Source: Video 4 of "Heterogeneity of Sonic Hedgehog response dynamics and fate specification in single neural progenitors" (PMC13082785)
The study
The authors film living zebrafish embryos and track single neural progenitors, measuring a reporter of the response to the signal Sonic hedgehog (Shh) and a reporter of cell fate in the same cells over time.

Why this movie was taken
It is one of the datasets used for tracking, here from the posterior spinal cord (about somite levels 9-14). The embryo carries ptch2:kaede (reports Shh response; Kaede is converted from green to red by the 405 nm laser during imaging) and olig2:gfp (a fate reporter, strong in motor neuron progenitors). Membrane EBFP2 mRNA, injected into one blastomere at the 8- to 16-cell stage, labels some cells for tracking. Display colours are presumably blue for EBFP2, red for Kaede and green for GFP. Confocal stacks, embryo mounted dorsally, one about every 6 min at 28°C. Clock hh:mm, from 08:00 to 17:54, probably hours after fertilisation. Scale bar apparently 10 µm, from the Video 2 caption ("same below"), but unsure. The file may contain more than one view or repeat; unsure.

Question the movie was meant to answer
How do the cells and tissue of the posterior neural region move and change shape, and where and when does each reporter appear?

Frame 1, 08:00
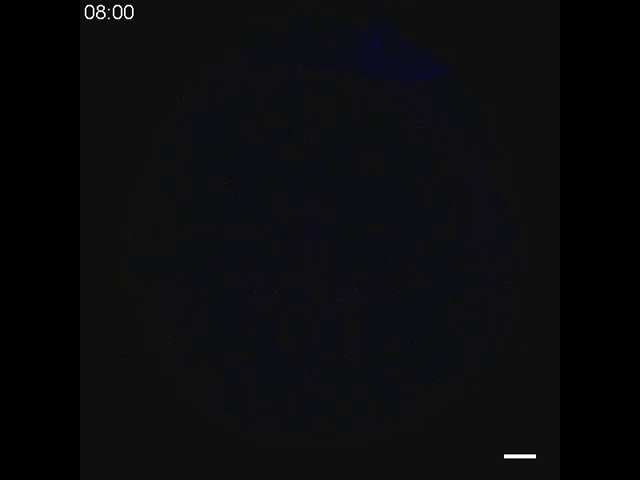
The embryo's blastoderm has not yet spread over most of the imaged field, so what is seen is mainly bare yolk, which the posterior body will cover before either reporter has visibly switched on. In zebrafish, neural progenitors then converge on the midline and the plate thickens into a keel, a rod and a tube. Shh from the notochord beneath, and later from the floor plate, patterns them (PMC3369957): cells nearest the source usually respond most strongly. Ptch2 is both a Shh receptor and a target of the pathway, so ptch2:kaede reports response, while olig2:gfp marks progenitors heading toward motor neuron fate. Both lag behind the genes they report, since the fluorescent protein must be made and mature. Tracking cells as the tissue reshapes will show whether a cell's signalling history matches its fate.

If the clock is hours after fertilisation, the embryo is still gastrulating at 08:00 and epiboly is incomplete. A faint, rounded domain about 12 bar lengths across is probably this uncovered yolk, glowing weakly by autofluorescence or scattered label. A dim EBFP2-labelled patch lies at one edge of it, probably at or near the advancing margin; individual membranes are not resolved. No Kaede or GFP pattern follows cells or a midline, and the scattered bright pixels look like detector noise. That fits progenitors not yet reporting a Shh response or motor neuron fate, though weak expression could be hidden at this brightness.

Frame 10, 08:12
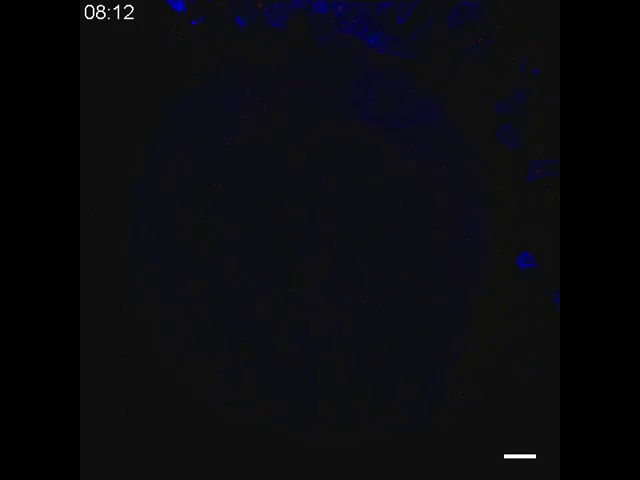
The blastoderm margin is arriving over the yolk, most likely because epiboly is carrying it toward closure around the posterior end of the embryo. Only a few labelled cells are visible at the border at 08:06. By 08:12 many EBFP2-outlined cells, some angular and elongated, lie along one border, with scattered ones down an adjoining side. The advance itself is modest; many of these cells probably become clear because the margin brings them over the yolk's curve into the imaged volume.

The rounded domain begins to narrow as they appear, as expected if blastoderm is replacing exposed yolk. In zebrafish epiboly the enveloping layer and deep cells together spread over the bare yolk surface (PMC8585776). An unlabelled gap separates the labelled cells from the yolk domain; it could hold unlabelled cells of the margin, or the yolk's own surface layer. The original patch dims and shifts inward with the border, so it may be blurred light from the margin.

A few Kaede-channel specks sit near labelled cells, but none fills a cell, and no olig2:gfp-positive cell is evident. A Shh response or motor neuron fate therefore still cannot be read.

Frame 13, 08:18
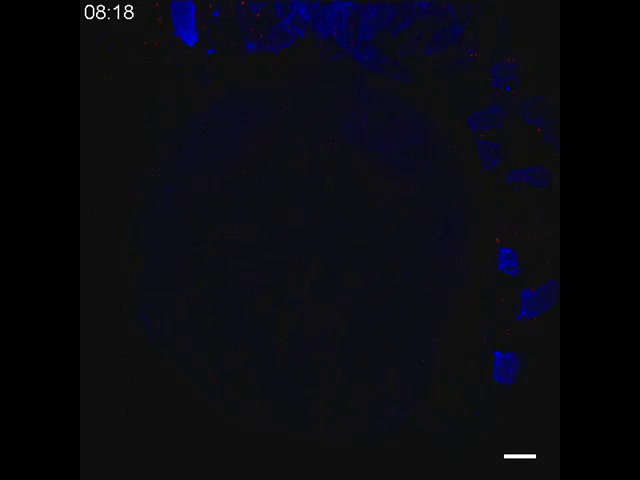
The blastoderm keeps closing in around the yolk, as expected of the last phase of epiboly. Cells already visible at 08:12 move inward together by very roughly half a cell to one cell width, and the yolk domain narrows by about 10%, from 11 to 10 bar lengths. Cells on two adjoining sides move toward the domain, and another EBFP2-labelled cell appears farther along the flank. An enclosing margin explains this better than simple sideways drift, although some shift of the embryo could add to it. Several profiles also widen, probably because more of each cell has come into the imaged volume.

The isolated flank cells have angular corners and short projections, consistent with motile gastrula cells, though no projection can be followed extending. Because labelling is mosaic, the spaces between them may hold unlabelled neighbours.

Specks in the Kaede channel now concentrate within the cell layer, including the gaps between labelled cells, so some are probably granules or debris rather than the detector noise I first suggested. They do not fill cells as free Kaede should. No olig2:gfp-positive cell is evident, so neither Shh response nor motor neuron fate can yet be read.

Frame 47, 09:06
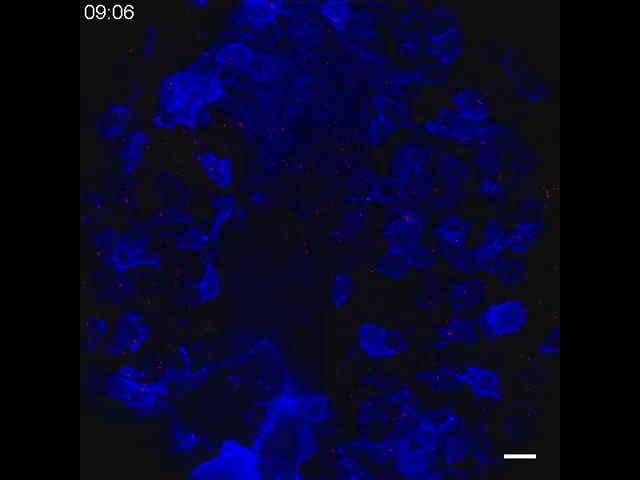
The blastoderm is enclosing the yolk from all sides, as in blastopore closure. Exposed yolk narrows steadily from about 10 bar lengths at 08:18 to 6–7 by 08:36 and 3–4 by 09:00, leaving a strip along the future axis. Deep cells on both flanks move toward the strip, while the denser tissue at one end advances along it. One isolated cell stays recognisable throughout, covering about five cell widths, faster before 08:48 than after, and broadly keeping pace with the shrinking yolk edge. Epiboly therefore probably carries these cells, with their own crawling and convergence adding to it.

These cells put out and withdraw short projections within one or two frames, as expected of cells crawling on their neighbours or on matrix. Their layer, neural or mesodermal, remains uncertain.

From about 08:24, much larger, straight-edged cells come in at the opposite end, with a sharp border facing the yolk. They are probably flattened enveloping-layer (EVL) cells, the embryo's outer epithelium, at its leading margin.

Kaede remains in specks, apart from one compact spot over the yolk at 08:24 that is gone by the next frame, probably debris. No olig2:gfp-positive cell is evident, so movement precedes any readable reporter here.

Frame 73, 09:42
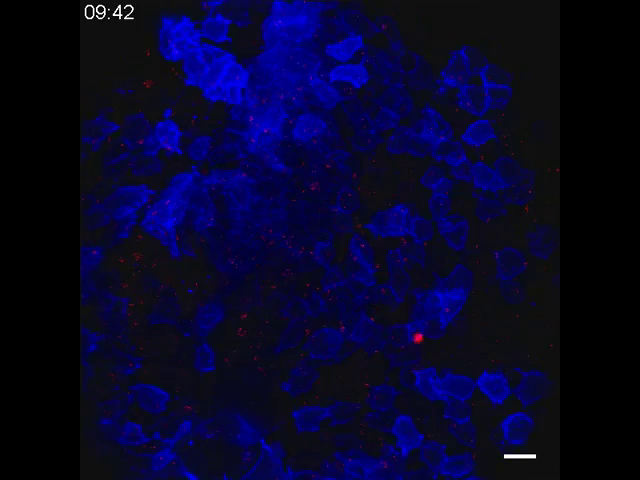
The blastoderm is completing its closure over the yolk strip, which has almost disappeared by 09:42, close to the time when zebrafish epiboly normally ends. Most of the sideways approach now comes from one flank. A bright cell there moves about two cell widths toward the midline while also advancing lengthwise; a clump on the opposite flank goes about three cell widths lengthwise with little inward movement. The large, probable EVL cells shift lengthwise too, so epiboly or embryo drift probably carries all layers, with convergence added.

That bright cell is rounded at 09:12 and replaced by two smaller neighbours at 09:18, probably a division during migration. An isolated cell trails a thin process toward the clump until 09:18, gone by 09:24, perhaps a retraction fibre or a contact being lost. The clump itself spreads into a ragged wedge.

Two compact Kaede-channel spots appear far apart in successive frames, probably debris. Neither reporter yet fills cells, so reshaping still precedes readable response or fate.

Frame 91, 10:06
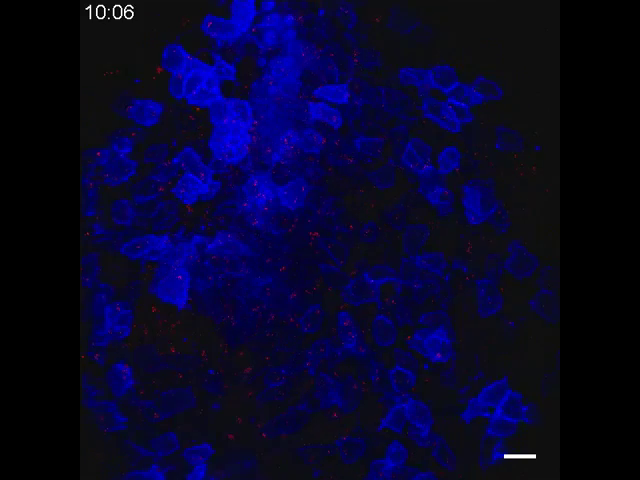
The posterior tissue is now both narrowing and lengthening, as convergent extension would produce, with cells on both flanks nearing the axis. A bright cell on one flank moves about one cell width inward and two lengthwise; its opposite-flank counterparts move up to one cell width inward. Inward motion from both sides cannot be simple sideways drift, so the one-flank bias noted at 09:42 has not persisted. Cells near the axis travel roughly 1.5–2 cell widths lengthwise, the far lateral ones often half that or less, so extension probably adds to any shared epiboly or drift, though slight rotation could contribute.

The large clump beside the dense axial strip also lengthens by about a quarter, suggesting its cells rearrange as they advance. On the opposite flank, separate cells draw together by 10:00 into a cluster with shared borders, which is expected as tissue compacts.

The isolated Kaede-channel spot vanishes, supporting debris. Neither reporter fills cells, so these movements still precede readable Shh response or fate.

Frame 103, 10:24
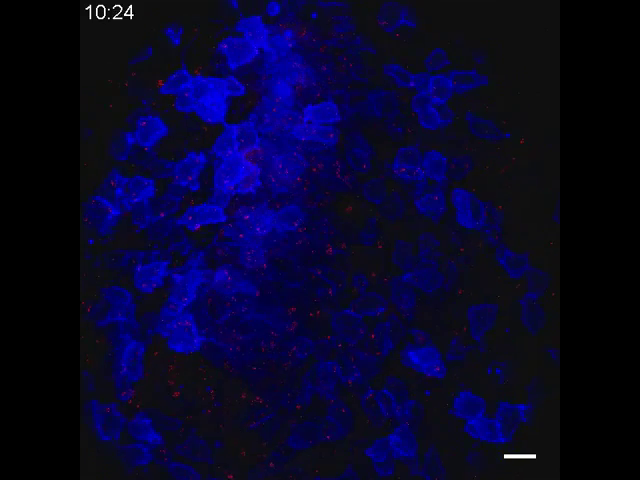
Convergent extension continues, and stretching within each flank now separates it better from whole-embryo drift. On the more densely labelled flank, anterior cells advance about half a cell width, but the leading clump about one and a half (roughly 15 µm if the bar is 10 µm), so the distance between them grows by around 15%. Opposite-flank cells move mainly inward and advance much less, so the rotation I raised at 10:06 probably contributes, but rotation alone would not stretch a flank.

Beside the axial clump, two touching cells apparently part: one stays behind with short projections, while the other moves ahead and by 10:18 lengthens toward the midline. Such mediolateral elongation is known to drive intercalation in other converging tissues, though one cell cannot establish it here.

A diffuse Kaede-channel patch appears at that clump's axial edge at 10:18 and persists at 10:24, about half a cell wide. It could be an early Shh-responding cell, or engulfed debris; its abrupt onset urges caution. No olig2:gfp-positive cell is evident.

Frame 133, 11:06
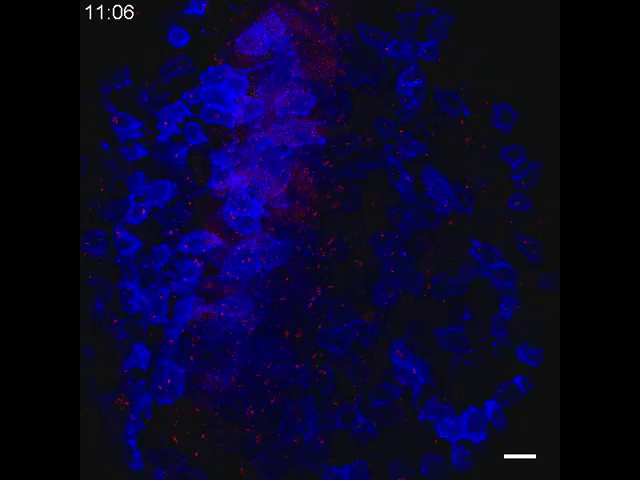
Cells along the axis have begun a readable Shh response while convergent extension continues. Diffuse Kaede rises from about 10:36 and, by 11:06, fills much of the dense axial strip, about equally strong through its presumed anterior half and in fainter patches posteriorly; the flanks still show only specks. This suits a midline source of Shh, probably the notochord, with response spreading broadly from anterior to posterior, although the earliest patch lay partway along the strip rather than at its anterior end. The 10:24 patch brightens into this domain, making a responding cell likelier than debris. Adaxial mesoderm beside the notochord also expresses ptch2, so some of the signal may not be neural.

Cells on both flanks move inward, roughly half to one cell width, and the lateral clump meets the strip, closing the gap between them. Anterior cells shift slightly forward while several posterior ones travel backward, by up to 1.5 cell widths, a divergence that drift cannot explain. Two axial cells also lengthen mediolaterally, strengthening the case for intercalation.

Only at 11:06 does a faint cluster of olig2:gfp pixels appear at the strip's edge, too weak alone to count as a cell, so the Shh report precedes any clear fate report.

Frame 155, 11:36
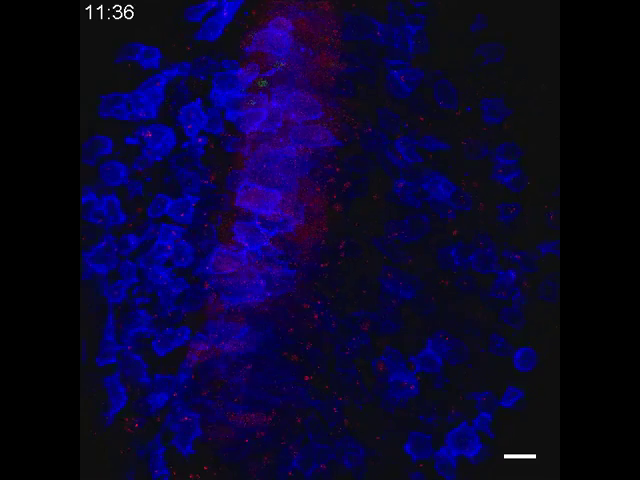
The first fate report has started inside the Shh-responding domain. The faint olig2:gfp cluster of 11:06 strengthens by 11:18 and is joined by others, giving a few small patches, each less than a cell wide, that persist near the anterior strip's edge. They lie between EBFP2-outlined cells, so they probably belong to unlabelled progenitors. Kaede was readable from about 10:36, so GFP trails it in the tissue, though no single cell yet shows this order.

Kaede also strengthens within identifiable cells. One at the strip's border, with Kaede at its inner tip at 11:06, becomes boxy and filled by 11:18, moving inward about two-thirds of a cell width, then mainly posteriorly. Box-shaped, mediolaterally long cells lining a straightening border could be adaxial mesoderm, notochord or neural.

Posterior Kaede patches move back over one cell width while anterior cells barely shift, stretching the axis by roughly 10%. A lateral cell rounds up at 11:36, probably entering mitosis.

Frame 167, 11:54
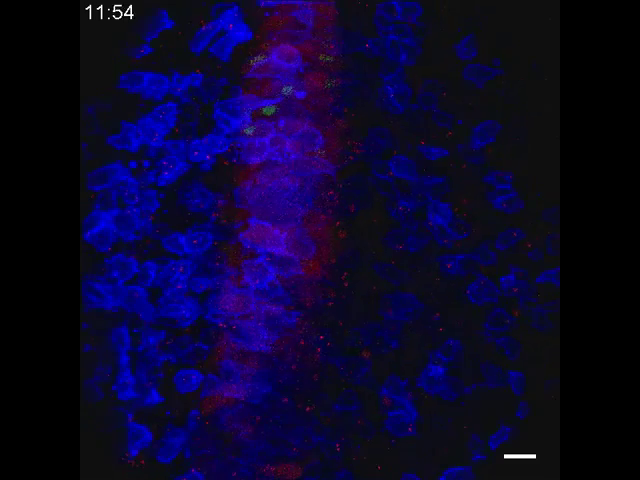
The fate report is now spreading to both sides of the axis. The three olig2:gfp patches seen at 11:36 keep their arrangement and travel with neighbouring cells, which supports real progenitors over noise, and the middle one brightens steadily. From about 11:42, fainter patches emerge near the strip's opposite edge and strengthen through 11:54, and from 11:48 another lies anterior to the first three. All sit within the anterior Kaede domain, as expected if motor neuron progenitors arise as paired rows on either side of the future floor plate. My edge placement was based on one side only. Unconverted Kaede could leak into this channel, but the patches do not follow the brightest Kaede.

Everything shifts posteriorly, by about 8 µm anteriorly but 16 µm at the posterior Kaede patches if the bar is 10 µm, so the axis stretches roughly 8% beyond shared drift. The denser flank moves inward, straightening the posterior strip.

The lateral cell that rounded at 11:36 elongates, then gives way to two smaller cells by 11:48, supporting mitosis.

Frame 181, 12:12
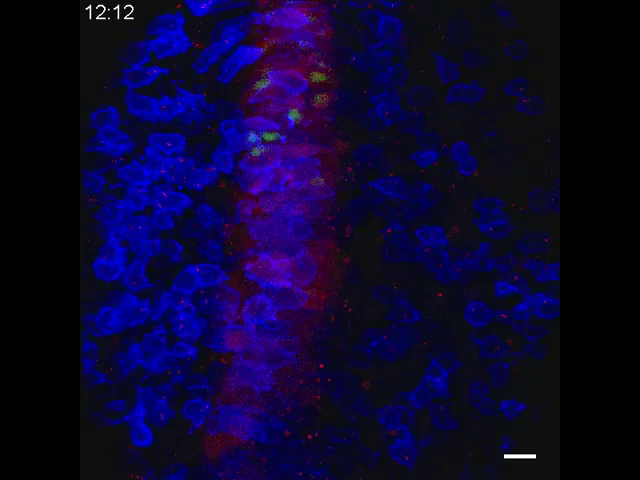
Progenitors on both sides of the axis are strengthening their motor-neuron-lineage report while convergence brings them together. The opposite-side olig2:gfp patches are now much clearer, and a new patch, faint at 12:00, brightens beside the earlier bright one by 12:12. Because these patches keep their arrangement as they strengthen, GFP is probably accumulating in the same cells. The new patch and one neighbour overlap EBFP2 label, so my "unlabelled progenitors" reading may not hold for all of them, although cells could overlap in depth.

The two sets of GFP-positive cells draw about 15–20% closer, which drift alone cannot produce. Cells on both flanks also move inward. Posterior Kaede cells move back farther than anterior GFP-positive ones (roughly 12 versus 8 µm, if the bar is 10 µm), lengthening the strip by about 4%. Most Kaede-positive posterior tissue still lacks visible GFP, consistent with later fate reporting there.

One cell on the sparser flank rounds by 12:00 and becomes two touching profiles by 12:12, probably dividing as it moves inward.

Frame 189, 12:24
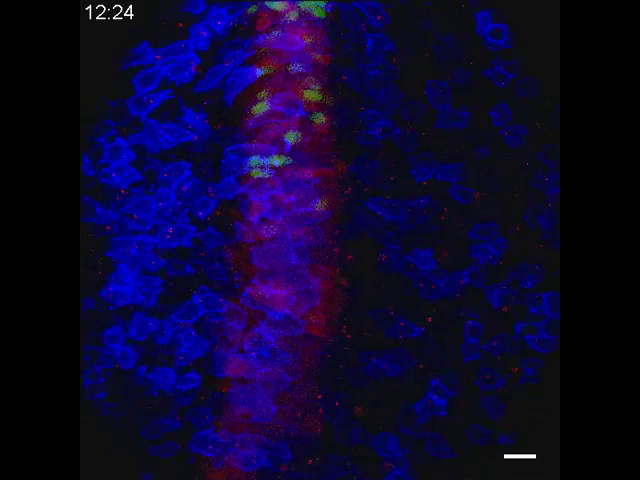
The fate report is spreading along the axis, most advanced anteriorly. A dense group of olig2:gfp-positive cells enters at the anterior end as the tissue slides posteriorly, so its brightness does not mean it has just switched on. Within tissue already in view, though, two patches that were faint or absent at 12:12 strengthen by 12:24, and another, very faint, appears from about 12:18 behind all the rest, on the denser-flank side. Together these suggest fate reporting progresses from anterior to posterior, as the Kaede response broadly appeared to.

Some patches, including a newly strengthened one, lie between the paired sets, so two clean rows were too simple a picture. Those cells may be at another depth, or not yet sorted.

Flank cells on both sides still move inward by roughly 4 µm, if the bar is 10 µm, and GFP-positive sets on either side of the axis draw about 10% closer, so the narrowing between them continues at much the same pace. Posterior Kaede cells travel slightly farther back than anterior cells (about 9 versus 7 µm), giving only modest lengthening.

A rounded cell on the sparser flank gives way to two touching profiles, probably another division.

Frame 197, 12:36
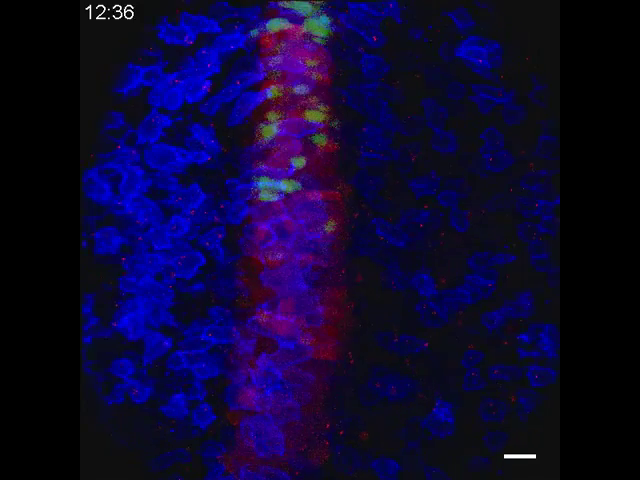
The anterior progenitors keep building up motor-neuron-lineage report as the neural strip compacts. A dense olig2:gfp group has now slid fully into view on both sides of the axis, and several patches already present, including the cluster near the denser flank, look fuller while keeping their arrangement. That suggests GFP accumulating in the same cells. The posteriormost patch, barely visible at 12:24, also brightens steadily through 12:36 as it travels back with its neighbours, so the report is extending posteriorly, though still faintly.

The anterior paired sets draw about 10% closer again, so convergence between them goes on. Beside the GFP-positive cluster, an EBFP2-outlined cell protruding beyond the strip loses its lateral end, leaving a straighter border. It probably pulled in, as intercalating cells do, though it may have left the imaged plane.

Posterior Kaede cells travel back about 8–10 µm against 6–7 µm anteriorly, if the bar is 10 µm, lengthening the strip by roughly 3%, so convergent extension continues gently within shared drift.

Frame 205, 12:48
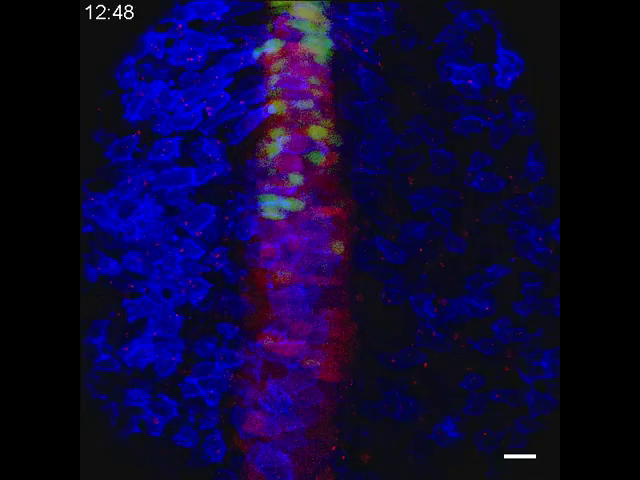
Progenitors of the posterior neural region keep building their fate report while the axis lengthens slowly, though not uniformly. Two neighbouring olig2:gfp patches on the denser-flank side fill in to form one nearly continuous streak, still in register with their neighbours, so GFP is probably accumulating there. The two posterior patches, one on each side of the axis, persist and brighten slightly. Fainter GFP-channel speckles farther back sit over Kaede-positive cells. They could be early expression or Kaede leaking into this channel, although most of the brightest Kaede there shows no GFP signal.

Mid-anterior cells slide back about 5 µm and posterior Kaede cells 7–8 µm, if the bar is 10 µm, stretching that stretch by about 3%. The anteriormost GFP-positive cells travel about 7 µm, gaining slightly on those ahead of them, so extension is not simply graded. Paired GFP sets show no consistent narrowing.

On the denser flank, a deep cell flattens along the axis and becomes a mediolaterally long box, as expected of an intercalating cell. Anterior cells on both flanks move inward, but the posterior strip and both posterior flanks shift sideways together, suggesting drift there.

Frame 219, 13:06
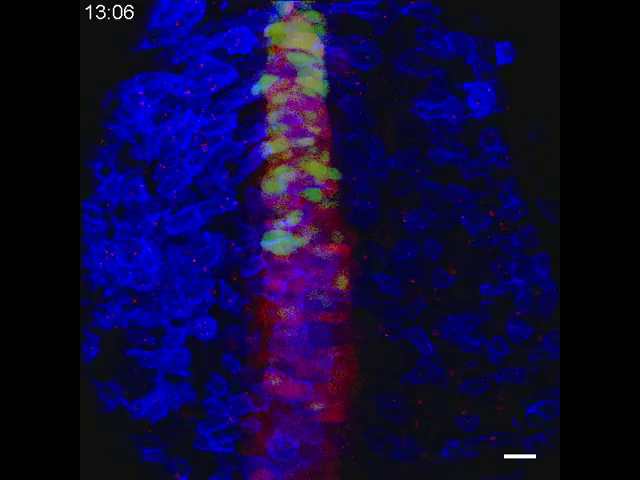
The posterior neural region is now extending mainly at its posterior end, while the progenitors with the strongest fate report slide back almost as a block. Over these 18 minutes the olig2:gfp-positive cells travel about 11–12 µm, if the bar is 10 µm, with hardly any change in spacing, whereas the most posterior Kaede cells move 14–16 µm. That stretches the posterior strip by roughly 6–7%, and the denser flank beside it lengthens similarly, so both probably share this extension. The paired GFP sets draw no closer, although anterior cells on the sparser flank move inward by up to about 9 µm.

The posteriormost distinct olig2:gfp patch brightens and faint ones emerge beside it, suggesting that fate reporting is beginning farther back. The weak speckles over Kaede cells noted at 12:48 travel with those cells, which argues against noise but does not exclude Kaede leakage.

A deep cell on the denser flank rounds up by 13:06, perhaps entering mitosis.

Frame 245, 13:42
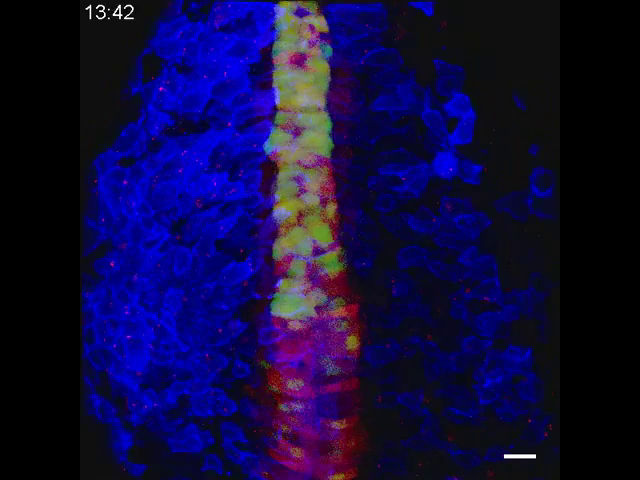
Progenitors along the axis are now joining the fate report in place. Weakly reporting, Kaede-positive stretches between the olig2:gfp patches fill in, leaving a nearly continuous GFP-positive column with scattered GFP-poor gaps. These gaps carry slightly less Kaede than the column around them, so they stand out by missing GFP and not by a stronger Shh response. The bright posteriormost group still marks the column's main edge, so the earlier "patches" probably reflected different onset times. Farther back, speckled cells become clearer, several roughly paired across the midline. One bright Kaede band beside them stays GFP-free, making simple Kaede leakage less likely as their sole source.

GFP-positive cells slide back about 18–20 µm, if the bar is 10 µm, and the Kaede cells behind them about 21 µm, stretching the strip by roughly 4%. Much of the column also narrows by about 10%, resuming the convergence that had paused at 13:06, while its posterior edge barely narrows.

On the sparser flank, one cell becomes two-lobed by 13:12, probably dividing, and another rounds up by 13:42. Both move more than 10 µm inward, so proliferation apparently accompanies convergence there.

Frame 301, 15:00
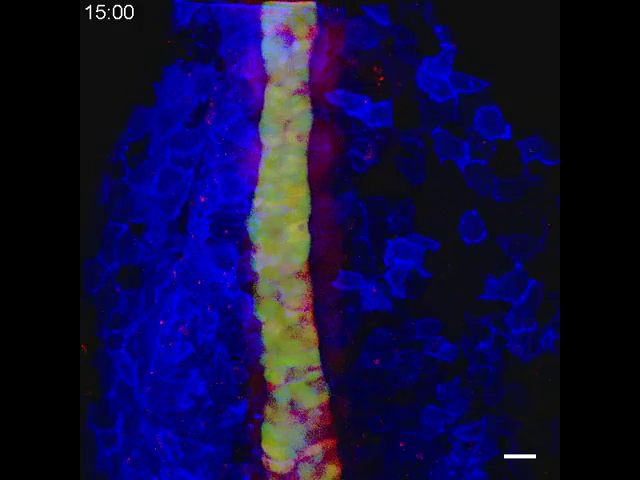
The motor-neuron-lineage column is lengthening steadily while most of its remaining gaps acquire the fate report. The bright posterior olig2:gfp group travels back about 42 µm, if the bar is 10 µm, while column tissue about 50 µm farther forward travels about 31–33 µm. The tissue between them therefore stretches by roughly 20%, about 12% of it by 14:30, around twice the pace of the extension at 13:42 and with no late surge. The column narrows by about 10% or less, so convergence in this plane could account for part of the stretch; change in depth, or added cells, may contribute. Speckled cells behind the group also brighten as they move, which supports real late expression over Kaede leakage, but the Kaede-only tissue leaves view, hiding any further posterior spread.

Fainter Kaede bands beside the column grow clearer and slightly scalloped, perhaps adaxial cells within forming somites.

On the sparser flank, the cell that rounded at 13:42 gives way to two touching cells by 13:54, supporting mitosis. Another bright cell moves toward the axis, becoming two by 14:48.

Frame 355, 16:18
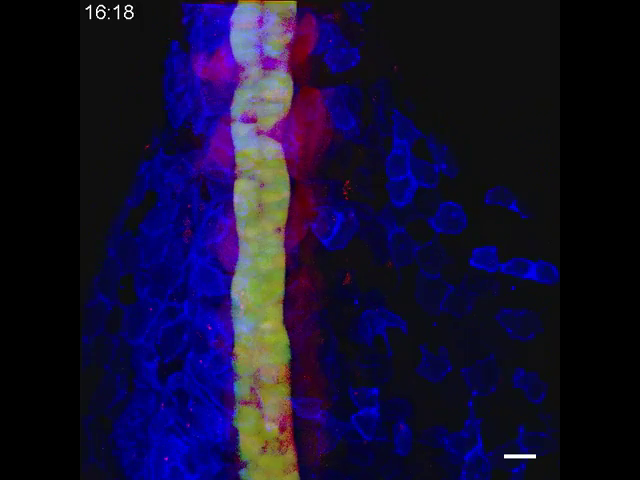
Segmental organisation is now emerging beside the axis while the neural column goes on lengthening. The flanking Kaede bands brighten and break into separate, rounded blocks, clearest anteriorly from about 15:36. This strengthens my earlier guess of Shh-responding adaxial cells in forming somites; adaxial cells are known to line the notochord before being incorporated into somites (PMC3486873). The blocks repeat every 2.5–3 bar lengths, whereas zebrafish somites are usually about 50 µm long, so the bar may be nearer 20 µm and my earlier distances too small.

By 16:00, tissue between anterior and posterior landmarks in the column lengthens by roughly 10%, somewhat slower than before 15:00. Anteriorly, an olig2:gfp-poor gap widens into a notch from 15:48. Stretching may be separating GFP-positive cells, or cells may have left the plane.

Cells on both flanks slide back as far as the column or farther, about three to five bar lengths on the sparser flank and just over four on the denser, against roughly three for the column. Tissues or layers may therefore shear past each other, though layer depth and drift could contribute. The pair formed by 14:48 moves this way, still touching, its shared border turning.

